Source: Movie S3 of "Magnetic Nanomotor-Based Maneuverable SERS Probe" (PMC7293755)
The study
The authors make rod-like magnetic probes, chains of Fe3O4 nanoparticles coated with silica and decorated with silver nanoparticles, for surface-enhanced Raman sensing. Nanorods average about 1.3 to 2.3 µm long, depending on preparation. They test how external magnetic fields act on the probes in liquid and around cells.

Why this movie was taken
It belongs to the single-cell part of the work. The cells are given as HepG-2, a human cancer line, in the matching figure. One panel, greyscale transmitted-light view on an inverted microscope (40x air objective stated for optical videos), with no fluorescent marker. A gradient magnetic field from electromagnetic coils is applied. A white arrow and text mark the "Targeted cell". The blue line in some frames is a drawn overlay, not part of the sample; the paper does not explain it. Camera rate is about 25 frames per second; playback speed is not stated and no clock is printed. Scale bar 25 µm.

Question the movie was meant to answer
How does a single probe behave among cells, and relative to the marked cell, under a gradient magnetic field?

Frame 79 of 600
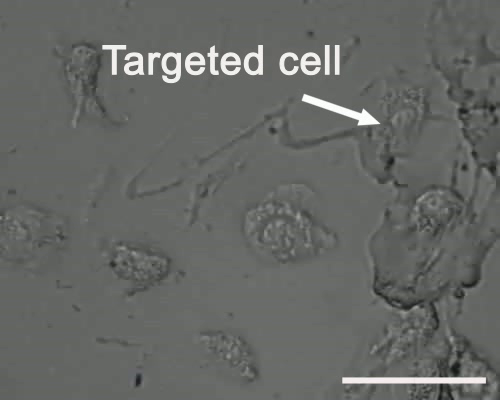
These are adherent HepG-2 cells, a human liver cancer line, sharing their medium with a magnetic Raman probe. Such cells hold on through integrin adhesions and spread by actin-driven protrusion. Here several isolated cells have compact, granular bodies, probably crowded with vesicles and other organelles, while a neighbour below the marked cell spreads a smooth, thin sheet with a thickened, possibly ruffled margin. Fine, kinked processes extend between the marked cell and open substrate; they could be protrusions or fibres left by retraction, and one frame cannot separate these.

The likely probe is the compact dark rod in cell-free medium, roughly 2 µm long and about 60 µm from the marked cell. Its size fits the nanorods, though other dark specks mean only its response to the field can confirm this. In such a probe, the Fe3O4 chain should align with the field and be pulled along its gradient against viscous drag, while the silver enhances Raman signals only from molecules almost touching it. Sensing one cell therefore requires bringing the rod to that cell's surface.

The experiment tests whether magnetic force can do this selectively. For now the presumed probe touches no cell, and a still frame cannot show whether it is moving.

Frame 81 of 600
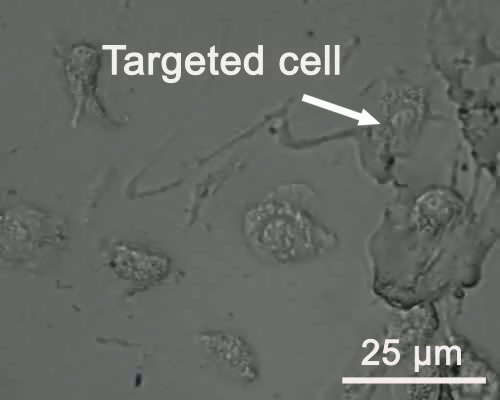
Neither the cells nor the presumed probe changes visibly over these two frames. The marked cell, its fine processes and the thin margin of the spread neighbour all keep their outlines. This is expected, because the interval is about 0.08 s if playback is real time, and actin-driven edges in cultured cells typically move only micrometres per minute.

The dark rod also keeps its position and tilt, still far from the marked cell. This does not show that it is stuck or insensitive to the field. Brownian motion would probably shift a free 2 µm rod by only a fraction of a micrometre in this time, and a weak magnetic pull against viscous drag could be just as hard to see. The picture may also be held still while labels are added, so this stillness says little about the rod's mobility. Its identity as the probe remains unconfirmed.

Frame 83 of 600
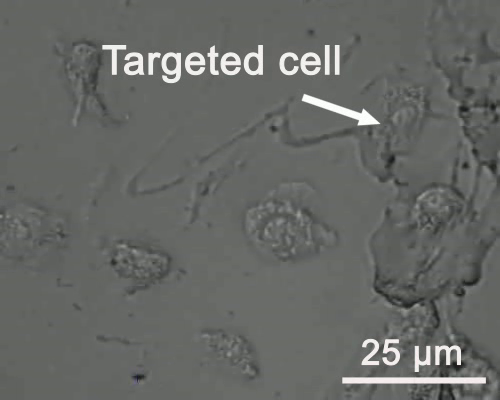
The dark rod has swung through roughly a right angle between two successive pictures and then holds its new orientation, while its centre stays within about a micrometre. This is what a magnetic torque should do: the Fe3O4 chain magnetises most easily along its length, so it turns toward a changed field. Reorienting needs only a uniform field, whereas pulling the rod along needs a gradient, and no clear travel is visible yet. Thermal motion would probably turn a free 2 µm rod by only some 10–20° in the roughly 0.1 s between refreshed pictures, so the turn strengthens its identification as the probe and argues against firm adhesion to the substrate. The whole view, cells included, also jumps by about 0.35 µm at this step; that could be a cut or released still, which could hide a slower turn, or a jolt as the coils switch. A small mark at the rod, perhaps the start of the drawn overlay, blurs its exact angle.

The cells and neighbouring specks do not turn with it, making bulk flow unlikely. The probe still touches no cell.

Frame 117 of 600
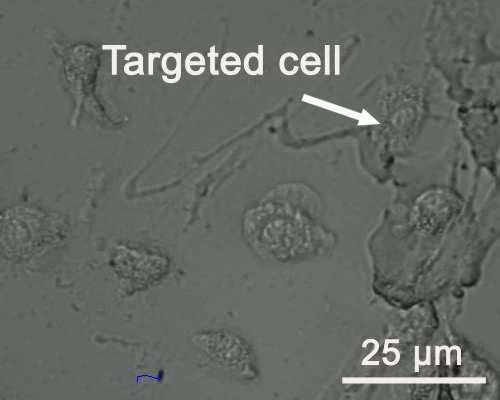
The probe is now being pulled through the medium as well as turned. It travels about 4 µm with its long axis along its path, mostly in the first half of the interval, then swings to nearly crosswise and almost stops. The drawn line lengthens with the rod, so it evidently traces the rod's route.

This fits gradient pulling on an aligned Fe3O4 chain, then a change in field; the pause may be a weak gradient or brief surface contact. If playback is real time, the early speed is roughly 6 µm/s, needing only about 0.1 pN against viscous drag. Brownian motion would probably shift it less than 1 µm in that time. The specks around it stay put, which argues against flow unless they are stuck down. One distant speck, beside a cell across the field from the marked one, drifts about 2 µm the same way; it could be another magnetic particle, or a sign of flow.

The probe has gained only about 3 µm on the marked cell, still nearly 60 µm away, and touches none. The cells hold their positions; their crisper edges and fibres reflect image quality, not growth.

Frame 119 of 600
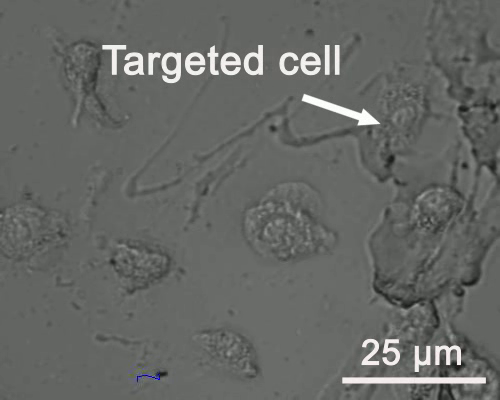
The probe has turned again, without yet being carried anywhere. It still lay nearly crosswise to its drawn path in the previous picture, then swung by roughly 80° in one picture step, at most about 0.1 s, to lie almost along its earlier direction of travel, while its centre moved by less than about half a micrometre. The field direction probably switched, and the Fe3O4 chain followed it. If playback is real time, overcoming viscous drag that fast needs a torque tens of times thermal energy, so a Brownian turn is unlikely.

The whole view, cells included, jumps by about 0.2 µm at this step, opposite to its jump when the first run stopped. A simple cut would hardly reverse in this way; the coils may be tugging the stage or optics as they switch, which would tie the turn to the coil current.

The ready turn also weakens surface contact as the cause of the pause, at least any bond firm enough to stop rotation. Torque acts at once, whereas gradient pulling needs longer to produce visible travel. The cells show no response, as expected over 0.08 s with the probe still far from the marked cell.

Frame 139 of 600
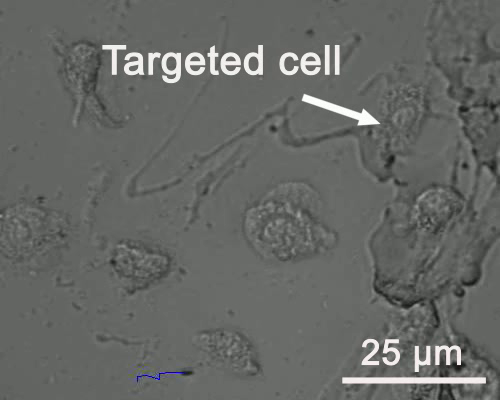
The probe has begun a second run, pulled along the axis it turned to just before. It covers roughly 4.5 µm at a fairly even pace in a nearly straight line, its long axis staying close to the path. The order is again turn, then travel: torque sets the Fe3O4 chain's orientation, and the gradient moves it. At this scale inertia is negligible, so steady speed implies a nearly constant magnetic force balanced by drag. If playback is real time, about 5–6 µm/s matches the first run, suggesting a similar pull and making lasting surface contact an unlikely cause of the earlier pause. The distant speck that drifted during the first run again moves about 2 µm the same way, as another magnetic particle in the same field should; flow could also carry both, but would not explain turning before travel.

The path runs oblique to the marked cell, still about 55 µm away, and has brought the rod within a few micrometres of an unmarked cell's edge without visible contact. The operator may be steering in segments around it. No cell visibly responds.

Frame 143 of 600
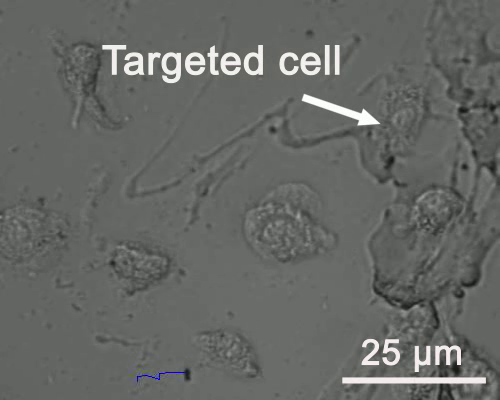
The probe has ended its second run with another right-angle turn. Within three frame steps it swings from along its path to crosswise, then holds that angle, while its centre shifts by no more than about 0.4 µm. The coils have probably switched the field direction, taking away the forward pull as the Fe3O4 chain realigns. Continuing at its earlier pace would have carried it nearly 1 µm if playback is real time, and a rod this small cannot coast because viscous drag stops it almost instantly.

It pivots near its middle rather than about one end, as expected for magnetic torque on a free rod and not for one anchored at a tip. The drawn track already has a sideways step of about 1 µm near the previous crosswise turn, so that "pause" may have been a brief sidestep. Another could follow, either past the nearby unmarked cell or away from it.

The rod has not visibly touched that cell, and no cell responds.

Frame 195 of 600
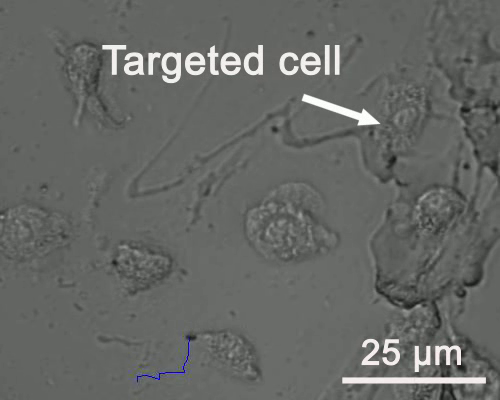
The probe has made a third run, roughly perpendicular to the second and along the axis it had just adopted. It first holds this orientation almost in place for about 17 frames, then covers some 6 µm lengthwise. At 25 frames per second this averages 7–8 µm/s, slightly fastest at the start. The delay separates the two actions: the field can hold the Fe3O4 chain aligned with little net pull, until a stronger gradient probably starts the run. The distant second particle behaves alike: it hardly moves during the wait, then travels about 2.4 µm the same way once the rod starts. Two separate particles waiting and starting together point to the field rather than brief surface sticking, although the coil current is not shown.

By the end the rod has turned nearly crosswise again, with its leading end at, or within about 1 µm of, the tapered tip of the unmarked cell. Contact cannot be judged without depth information; the rod could lie above the thin edge. That cell shows no deformation or retraction. The rod has gained about 5 µm on the marked cell, still nearly 50 µm off.

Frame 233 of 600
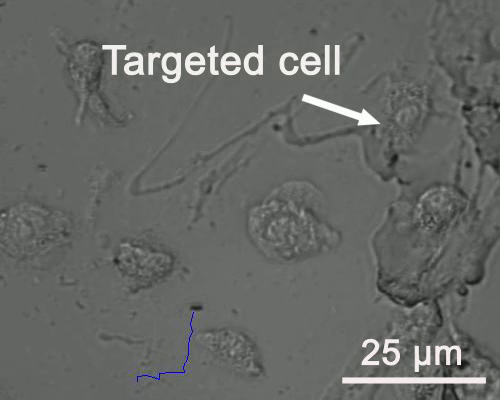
The probe leaves the unmarked cell's tip freely, which argues against any firm adhesion there. The rod swings back from crosswise to lengthwise and resumes the third run's direction, covering about 5 µm in the first half of the interval. At 25 frames per second that is about 6–7 µm/s, close to the earlier runs, so neither strong drag from the cell surface nor a tether seems to slow it. The cell's tip is not visibly pulled out or dented, although passing contact remains possible.

The rod then turns crosswise again and holds that angle almost in place for at least half a second. Brownian rotation would probably scramble a free rod's angle noticeably in that time, so the field is likely still on, keeping the Fe3O4 chain aligned while the net pull is too weak to carry it. The rod is now several micrometres clear of the unmarked cell and about 45 µm from the marked one; its new axis could set up a sideways run past the unmarked cell. No cell visibly responds.

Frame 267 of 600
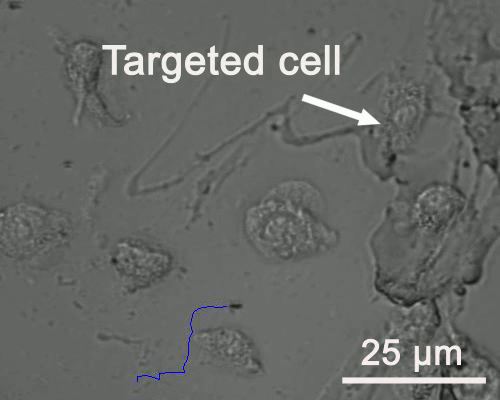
The probe has started the sideways run that its last turn set up. It is pulled lengthwise from the outset and covers about 7 µm on a nearly straight path, with its long axis tilting only slightly. At 25 frames per second the pace is a nearly constant 4.5–5.5 µm/s, so magnetic pull and viscous drag stay close to balance. That is a little slower than the earlier runs, which a weaker gradient or a rod nearer the substrate could explain.

The distant second particle, in open medium, lies along the same axis and travels about 4–5 µm the same way. It also shared the direction of the earlier runs, so it is probably another magnetic particle: coil fields act on every probe in reach, and the steering is not private to one rod. Flow could carry both, but would not keep two separate particles parallel or turn them before they move.

The rod passes about 4 µm clear of the unmarked cell and gains roughly 5 µm on the marked one, about 40 µm off. No cell visibly responds.

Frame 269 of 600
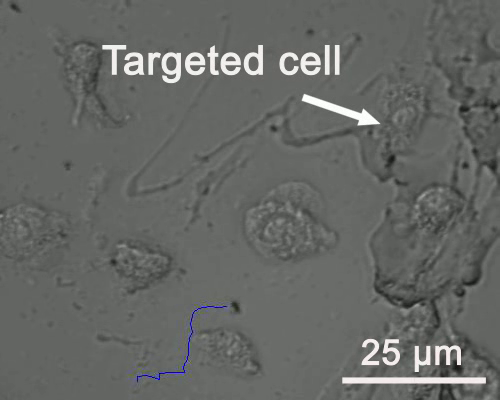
The coils have probably switched the field, interrupting the sideways run. The probe swings by roughly 60° between two successive pictures until it lies nearly crosswise to its track. Its centre moves little beyond a roughly 0.1–0.2 µm jump shared by the cells, so this is torque on the Fe3O4 chain without clear gradient pulling. The shared jump need not be a cut: the view has jumped one way as earlier sideways runs began and back as they stopped, so it probably marks the coils switching and jolting the stage or optics. The slight loss of focus at this step could have the same cause.

Two other dark specks turn at the same step: the second particle, in open medium, changes from elongated along the probe's old axis to more upright, and a larger one at the edge of the view tilts away from that axis. They are probably magnetic particles turning in the same field, although the focus change could contribute. This favours shared magnetic steering over flow, which would not turn separated particles together.

The probe is still about 40 µm from the marked cell, and no cell visibly responds.

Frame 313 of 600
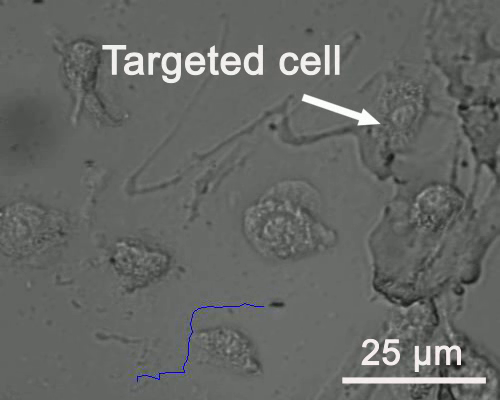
The probe is again pulled sideways along its earlier axis, so the last turn was a break in that run and not a new heading. It first stays near-crosswise with almost no travel, re-aligns after about half a second at 25 frames per second, then covers roughly 7 µm lengthwise. Its speed is nearly steady at about 5.5–6 µm/s from the start. With negligible inertia, this means the pull comes on quickly and is then balanced by constant drag. The crosswise turn at the end of a pull, whatever the next direction, may reflect how the coils are switched as much as deliberate aiming.

The second particle, in open medium, becomes elongated along the same axis and moves about 4 µm the same way, as does another dark speck farther off. Different magnetic content or height could explain their shorter travel, and the shared response supports a field acting on every probe in reach.

The rod passes between two unmarked cells without visible contact, now about 36 µm from the marked cell. No cell visibly responds; the broad new shadow is probably an object far out of focus.

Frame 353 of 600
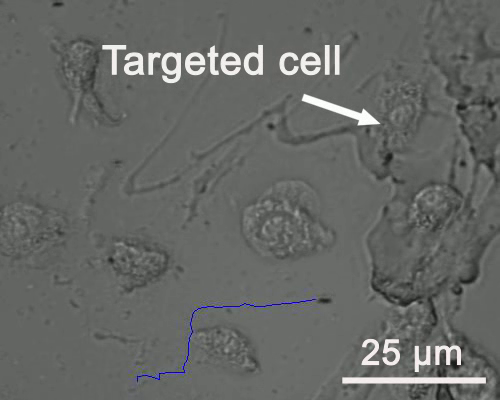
The probe extends its sideways run without a turn, held lengthwise by the field while the gradient pulls it about 8 µm on a path that tilts slightly toward the marked cell. At 25 frames per second it averages about 5 µm/s, perhaps easing from 5.5 to about 4 near the end, so pull and drag are nearly constant.

The second particle in open medium moves about 5 µm the same way, and the farther speck about 3.5 µm, again as expected of a shared field. The out-of-focus shadow crosses the field in the same direction at roughly 90 µm/s. It could be a large magnetic aggregate high above the cells or debris in faster flow there, but the probe does not surge as it passes.

The rod is now about 32 µm from the marked cell and 8 µm from its spread neighbour's edge, so reaching the target probably requires a turn. No cell visibly responds; their slight common shift is image drift.

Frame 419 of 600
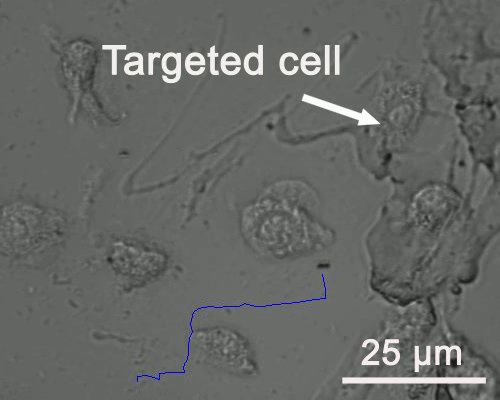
The probe has made the turn it needed and is now being pulled toward the marked cell. The sideways run stops at once as the rod swings nearly crosswise over two picture steps, and it then waits almost in place for about 1.1 s at 25 frames per second, its longest wait so far. The Fe3O4 chain therefore follows the new field well before the gradient carries it. It then travels about 6 µm lengthwise, at roughly 6 µm/s, matching earlier runs.

The rod next tilts past its path, then lies crosswise with almost no further travel. Its near end is about 3 µm from the central unmarked cell, so this probably sets up a sidestep through the gap beside the spread neighbour. The second particle in open medium turns upright, waits, moves about 2 µm the same way and then turns crosswise, all in step with the probe, which supports a shared field.

The probe is now about 27 µm from the marked cell, and touches no cell. No cell visibly responds.

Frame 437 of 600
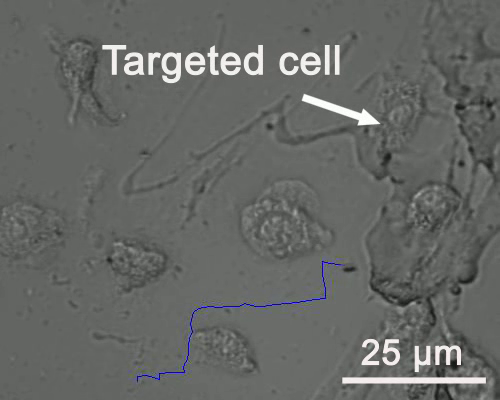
The probe is making the sidestep its last turn set up, pulled lengthwise away from the central unmarked cell into the gap beside the spread neighbour. It covers about 4.5 µm with almost no wait. At 25 frames per second this averages about 6.5 µm/s, rising from 5.5 to about 7. Since drag balances the pull, that modest rise could reflect a stronger gradient or varying height above the substrate.

The central cell's tapered corner is not drawn out as the rod leaves, so the cell was probably not tethered to it. The second magnetic particle moves about 3.5 µm the same way and now overlies a long fibre, so the field still carries both. Whether it touches the fibre is unclear.

The route gains only about 1 µm on the marked cell, still roughly 26 µm off, and leaves the rod's leading end about 3 µm from the spread neighbour's edge. Another turn is probably needed to avoid that cell. No cell visibly responds.

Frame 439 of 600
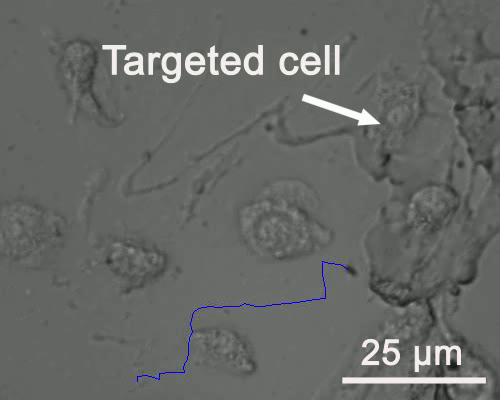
The probe has begun another turn just short of the spread neighbour. It shows no change for one frame step, then tilts by roughly 45° in the next, while its centre shifts only about half a micrometre. This fits magnetic torque on the Fe3O4 chain as the field direction changes, probably caught partway to a crosswise position that would let it run along the gap toward the marked cell. The whole view loses sharpness at the same step, so a cut or refocus could hide a slower turn and makes the exact angle uncertain.

The second magnetic particle, over the long fibre, also shifts by about half a micrometre and looks less elongated along the old axis. That fits a shared field and suggests the fibre has not captured it firmly, although defocus could contribute.

The probe stays about 2–3 µm from the spread neighbour and 26 µm from the marked cell. The cells' softer granularity comes from focus, not a response.

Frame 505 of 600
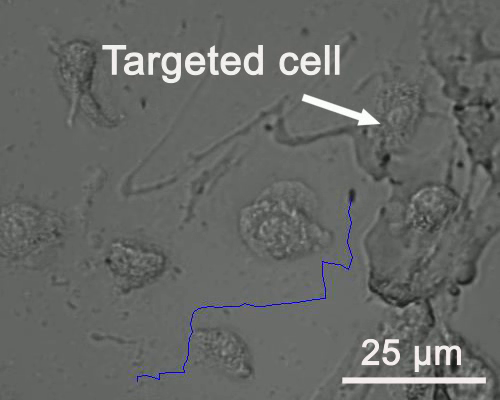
The probe completes its turn and is pulled through the gap toward the marked cell, in its longest direct approach so far. It first aligns crosswise to its old track and waits about half a second with little travel, then covers about 13 µm lengthwise. At 25 frames per second the pace stays near 6.5 µm/s throughout, so pull and drag balance from the outset. It passes 2–3 µm from the spread neighbour and about 3 µm from the central cell without visible contact, and neither edge dents or is drawn out. Sideways kinks under 1 µm could be Brownian motion or small steering corrections.

The second magnetic particle waits over the long fibre while the rod waits, then moves about 9 µm the same way and leaves the fibre, so it was not held there. The coils evidently steer both particles; only the chosen route makes the targeting selective.

The probe is now about 14 µm from the arrowed part of the marked cell, but perhaps only 5 µm from the dark-edged lobe beneath it, which may belong to that cell. No cell visibly responds; their sharper granules reflect refocusing.

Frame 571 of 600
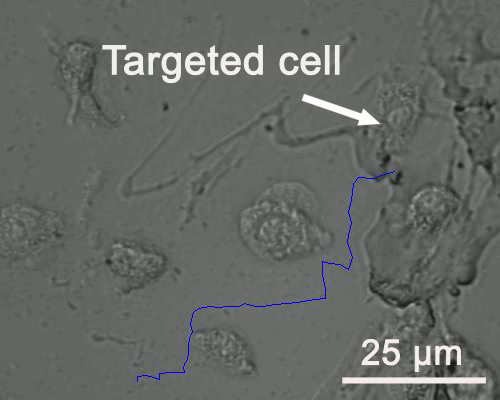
The probe has been steered to the lower margin of the marked cell's apparent lobe, its closest approach yet. It advances about 2 µm, turns crosswise and waits almost in place for roughly half a second, so torque again aligns the Fe3O4 chain before the gradient carries it. It then travels about 8.5 µm sideways, averaging 6–7 µm/s at 25 frames per second, into the narrow gap between the lobe and the spread neighbour.

For the last third of a second, the rod stands upright at the dark margin, pointing toward the marked cell's body. That it could still turn there argues against firm capture, although dark cell-edge structures make its outline hard to separate. It seems to overlap or lie within about 1 µm of that margin, but without depth information contact is unproven. The arrowed region is still about 9–10 µm away.

The second magnetic particle shifts about 4 µm the same way and turns upright at the same step, again fitting a shared field. Neither the lobe nor the neighbour visibly retracts or deforms, and nothing here shows uptake.

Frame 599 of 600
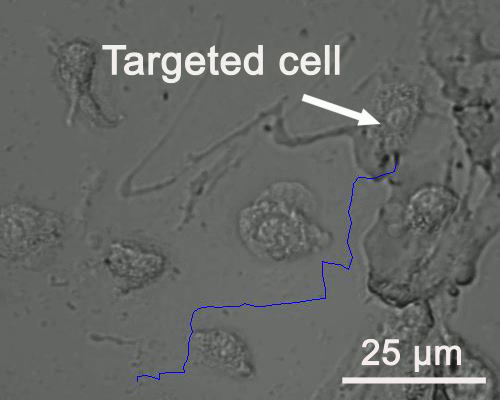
The probe is delivered onto the marked cell's apparent lobe, or just above it. It holds almost in place for about half a second with its long axis toward the cell body, then is pulled lengthwise about 3 µm. At 25 frames per second it starts at roughly 8 µm/s, so the cell margin does not visibly slow it. A dark kinked structure stays behind at the margin, so the earlier ambiguous outline was the rod beside a cell-edge feature.

Over the last seven or so frames the rod slows to perhaps 3–4 µm/s, still aligned and still advancing in the final picture. The second magnetic particle moves about 2 µm the same way and does not slow, so a weakened gradient is an unlikely cause. Extra drag at the cell surface is possible, but the slowing rests on three pictures of a rod partly hidden by the drawn line.

The rod now overlaps the lobe in projection, beside a dark granule that was there before, with its tip about 1 µm from the granular body. Its height is unknown, so binding is unproven, and uptake usually takes minutes or longer in other cells. No cell visibly deforms. The movie thus shows steering to one chosen cell, but not sensing.

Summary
The cultured HepG-2 cells stay spread and attached while a magnetic rod is steered through their medium. Torque turns the rod's Fe3O4 chain toward the field, then the gradient pulls it lengthwise against viscous drag. These actions often separate: the rod turns and waits for about half a second to a full second before it travels.

At 25 frames per second, if playback is real time, the rod first turns at frame 83 (3.3 s, just after a title card) and travels by frame 117 (4.7 s). It approaches one unmarked cell's tip by frame 195 (7.8 s) and leaves freely. A long sideways run, with one break, spans frames 233–353 (9–14 s). Further turns take it between the central cell and the spread neighbour by frame 505 (20 s), then to the marked cell's apparent lobe by frames 571–599 (23–24 s).

It covers about 80 µm for 60 µm of net displacement, mostly at 5–7 µm/s. A second, probably magnetic, particle far from it turns, waits and travels in step, at roughly half the speed. No cell visibly retracts, deforms or takes up the rod.

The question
A single probe can be turned, driven and paused along a chosen route among cells, and brought to the marked one. The movie answers the steering part clearly. Frames 83, 119 and 143 show turning with little travel; 139, 267 and 505 show directed runs; 571 and 599 show arrival. The second particle's matching turns and pauses make flow, Brownian motion or surface sticking poor explanations. The coil current is not shown, but the whole view jumps slightly, by up to about 0.4 µm, one way when runs start and back when they stop, as if the coils jolt the stage or optics. The field moves other particles too, so selectivity comes from the route.

Its behaviour at the cell is answered only partly. In frame 599 the rod overlaps the apparent lobe in projection, but its height is unknown, so contact, binding and uptake are unproven. The movie contains no Raman signal, so it cannot show sensing.

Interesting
First, the rod slows over the lobe in the last few pictures while keeping its alignment, but the second particle does not slow. That argues against a weakened gradient and leaves extra drag or contact at the cell surface as a possibility. Confidence is low, because only three pictures show it and the drawn line partly hides the rod. Reversing the field and imaging a labelled membrane in three dimensions would test it.

Second, the rod passes close to unmarked cells, and the second particle crosses a long fibre (frames 437–505), without capture. Adhesion to cell surfaces may be weak or slow, or the particles may ride above them. Confidence is moderate for no firm capture, low for the reason. Measuring detachment force against contact time, at known height, would test it.

Third, the kinked fibres near the marked cell persist for about 20 s, one with a dark bead at its bend. They could be retraction fibres left by migration, perhaps with a migrasome, which in other cells forms at the ends or branch points of such fibres (PMC10397319), or debris. Confidence is low. Time-lapse over hours with labelled membrane, actin and tetraspanin-4 would tell.

